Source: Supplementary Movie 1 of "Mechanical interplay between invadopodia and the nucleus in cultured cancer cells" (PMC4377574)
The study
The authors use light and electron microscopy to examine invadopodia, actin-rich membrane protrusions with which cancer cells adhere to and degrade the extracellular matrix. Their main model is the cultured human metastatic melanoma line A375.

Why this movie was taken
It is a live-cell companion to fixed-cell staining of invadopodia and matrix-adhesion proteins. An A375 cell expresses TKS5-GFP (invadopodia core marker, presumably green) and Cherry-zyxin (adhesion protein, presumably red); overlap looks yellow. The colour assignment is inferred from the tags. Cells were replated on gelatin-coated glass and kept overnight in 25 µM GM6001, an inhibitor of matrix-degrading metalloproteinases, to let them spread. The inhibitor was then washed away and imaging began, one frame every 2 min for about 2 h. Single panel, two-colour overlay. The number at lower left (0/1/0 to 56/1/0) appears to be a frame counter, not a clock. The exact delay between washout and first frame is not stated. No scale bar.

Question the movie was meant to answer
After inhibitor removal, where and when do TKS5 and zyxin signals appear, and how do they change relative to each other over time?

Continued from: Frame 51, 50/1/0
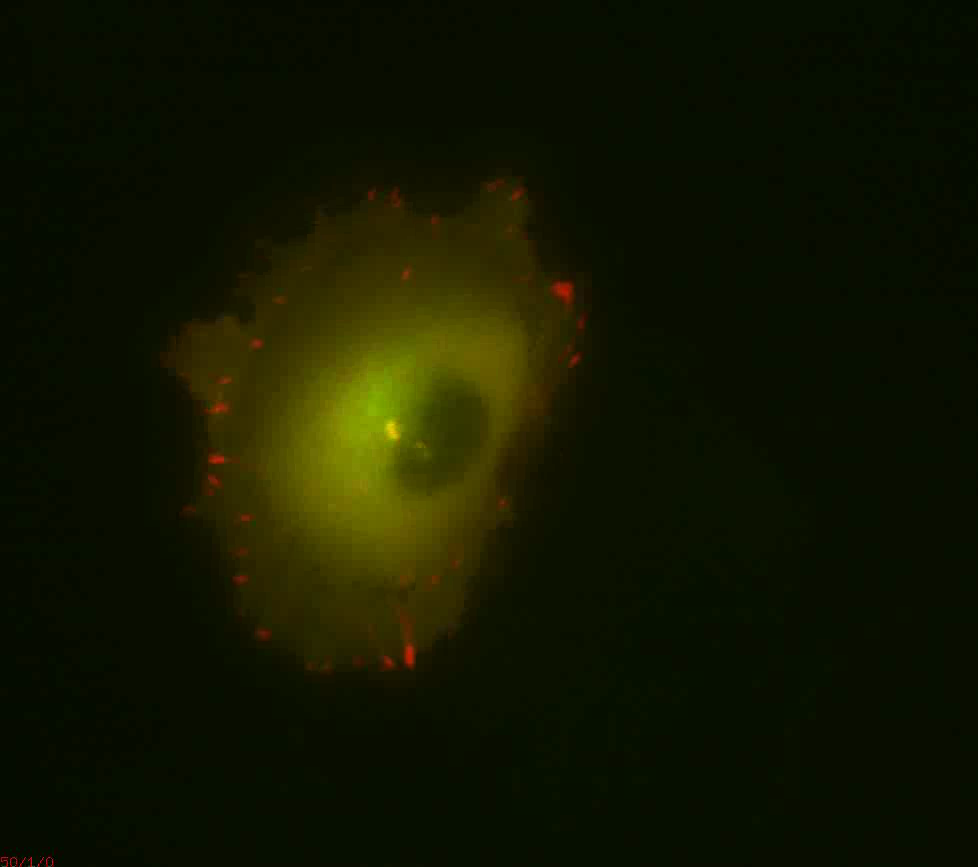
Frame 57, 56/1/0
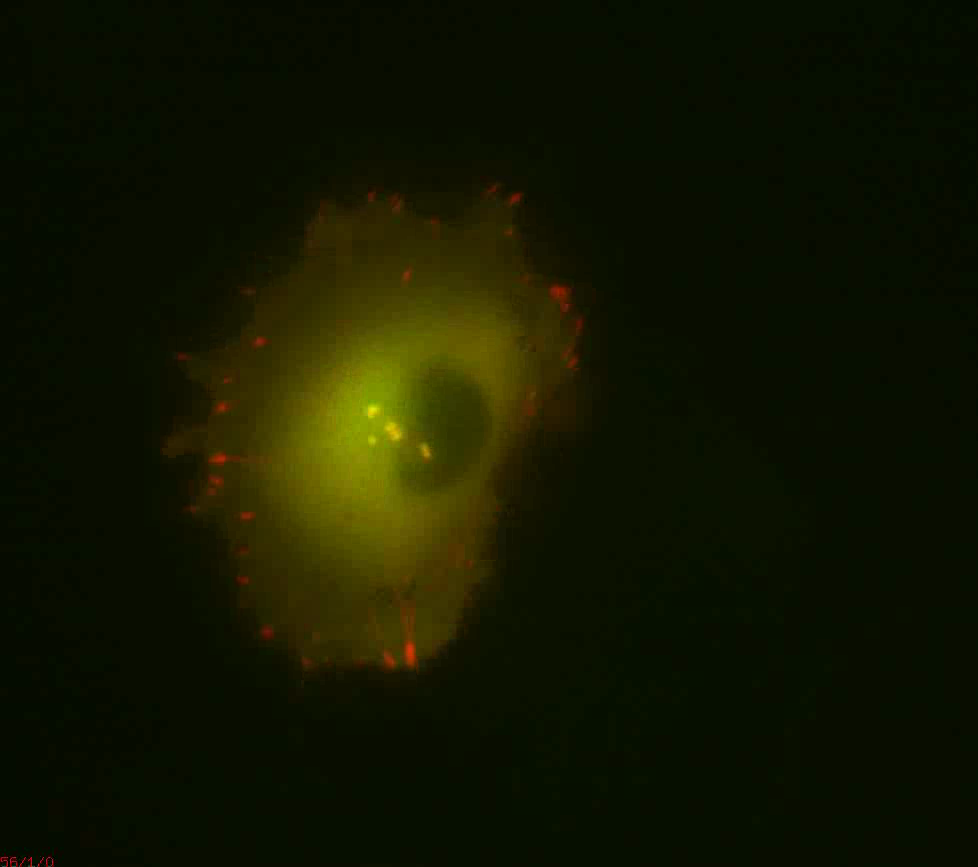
The cell now builds a cluster of probable invadopodia beside and beneath the nucleus. The first site loses about 60% of its zyxin within 2 minutes and three-quarters by 104 minutes, while TKS5 dims by less than a third. It then takes a two-lobed form again and regains zyxin. Its neighbour beneath the nucleus behaves differently: both signals fall almost to background at 102 minutes, then return at nearly the same place by 106. A lasting TKS5 platform could explain the first recovery but not the second, where membrane shape, residual adhesion or TKS5 too faint to detect may mark the place. In the last 4 minutes a third punctum appears nearby, carrying both proteins when first seen; its zyxin then doubles while TKS5 rises by about half. A smaller fourth follows, also with both. At this frame rate the two proteins therefore appear together, and zyxin builds up more afterwards. Clustering could reflect local Src or phosphoinositide signalling, though neither is visible here.

Meanwhile the front lobe collapses into a zyxin-tipped spike as small lobes emerge below it and higher on the flank. Most marginal plaques hold their positions, and zyxin streaks sharpen behind the lower plaques, but none gains TKS5 puncta. By about 112 minutes, zyxin therefore serves two separate structures: marginal adhesions throughout, and perinuclear TKS5 sites only late. Matrix degradation remains untested.

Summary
This A375 cell grips gelatin through marginal focal adhesions, where zyxin marks links to tensioned actin, and later builds probable invadopodia on TKS5 scaffolds. Zyxin plaques line the margin from the first frame, while TKS5 is only a diffuse pool in the thick cell body. For about 86 minutes the cell remodels adhesions without visible invadopodia. Its nuclear side withdraws by about 14 minutes, then protrusion shifts around the margin, reaching the former rear by about 72 minutes and returning to the front by about 86. Many plaques hold still as lobes pass over them. Others strengthen as edges withdraw, consistent with maturation under tension, while some fade or slide.

At about 88 minutes TKS5 and zyxin appear together in puncta beside and within the nuclear outline, probably on the ventral membrane, and zyxin's share grows over the next few minutes. The sites fluctuate independently and form a small cluster by 112 minutes. Marginal plaques never gain TKS5 puncta, in line with other A375 work in which TKS5 stays out of focal adhesions (PMC10006204). Restored proteolysis may permit this switch; in other melanoma work GM6001 blocked gelatin degradation and shortened invadopodia (PMC10006204). Degradation is not visible here.

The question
The movie answers partly. Zyxin is present in marginal plaques from 0/1/0 and keeps remodelling there, still without TKS5 puncta at 43/1/0. TKS5 puncta first appear at counter 44/1/0 (frame 45), about 88 minutes into imaging at the stated 2-minute interval, beside and apparently beneath the nucleus. The authors' legend instead says cores and zyxin rings formed 45 minutes after inhibitor withdrawal; that number matches the frame count rather than the calculated time, and the mismatch cannot be settled here. Zyxin is already detectable in the first, second and third sites when each becomes distinct, and it then rises more than TKS5; the notes at 50/1/0 and 56/1/0 cover these steps. The movie therefore shows near-simultaneous arrival, as the legend implies, and does not establish that TKS5 comes first. No zyxin ring is resolved around a core. Zyxin can later fall and return while TKS5 persists at one site, whereas at another both nearly vanish and return. These points rest on few sites sampled every 2 minutes in one cell. Haze could hide earlier clusters, washout delay is unknown, and no inhibited control is shown.

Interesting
First, both early sites switch off and on in place, but differently: one loses mostly zyxin while TKS5 persists, the other loses nearly all of both. TKS5 may be a lasting platform at some sites, while membrane shape or residual adhesion marks others. Marginal plaques stay sharp and bright meanwhile, so a general focus change is unlikely; confidence is moderate. Faster TIRF imaging with an actin marker, plus Arp2/3 inhibition, would test it.

Second, probable invadopodia cluster beside and beneath the nucleus, near the brightest TKS5 pool. Another movie of this study, on a different A375 cell, shows ventral protrusions indenting the nucleus above actin spots within its outline, which supports the ventral reading here. Local phosphoinositides, vesicle delivery or nuclear pressure on the ventral membrane could favour this place. The location is clear in this cell, but the cause is a guess. Lipid and MT1-MMP reporters, or displacing the nucleus, could separate these ideas.

Third, zyxin streaks extend inward from lower marginal plaques at about the time puncta form. Rising actomyosin tension might promote both, or the timing may be coincidental; confidence is low. Traction-force imaging across many cells, with acute myosin inhibition, would test the link.

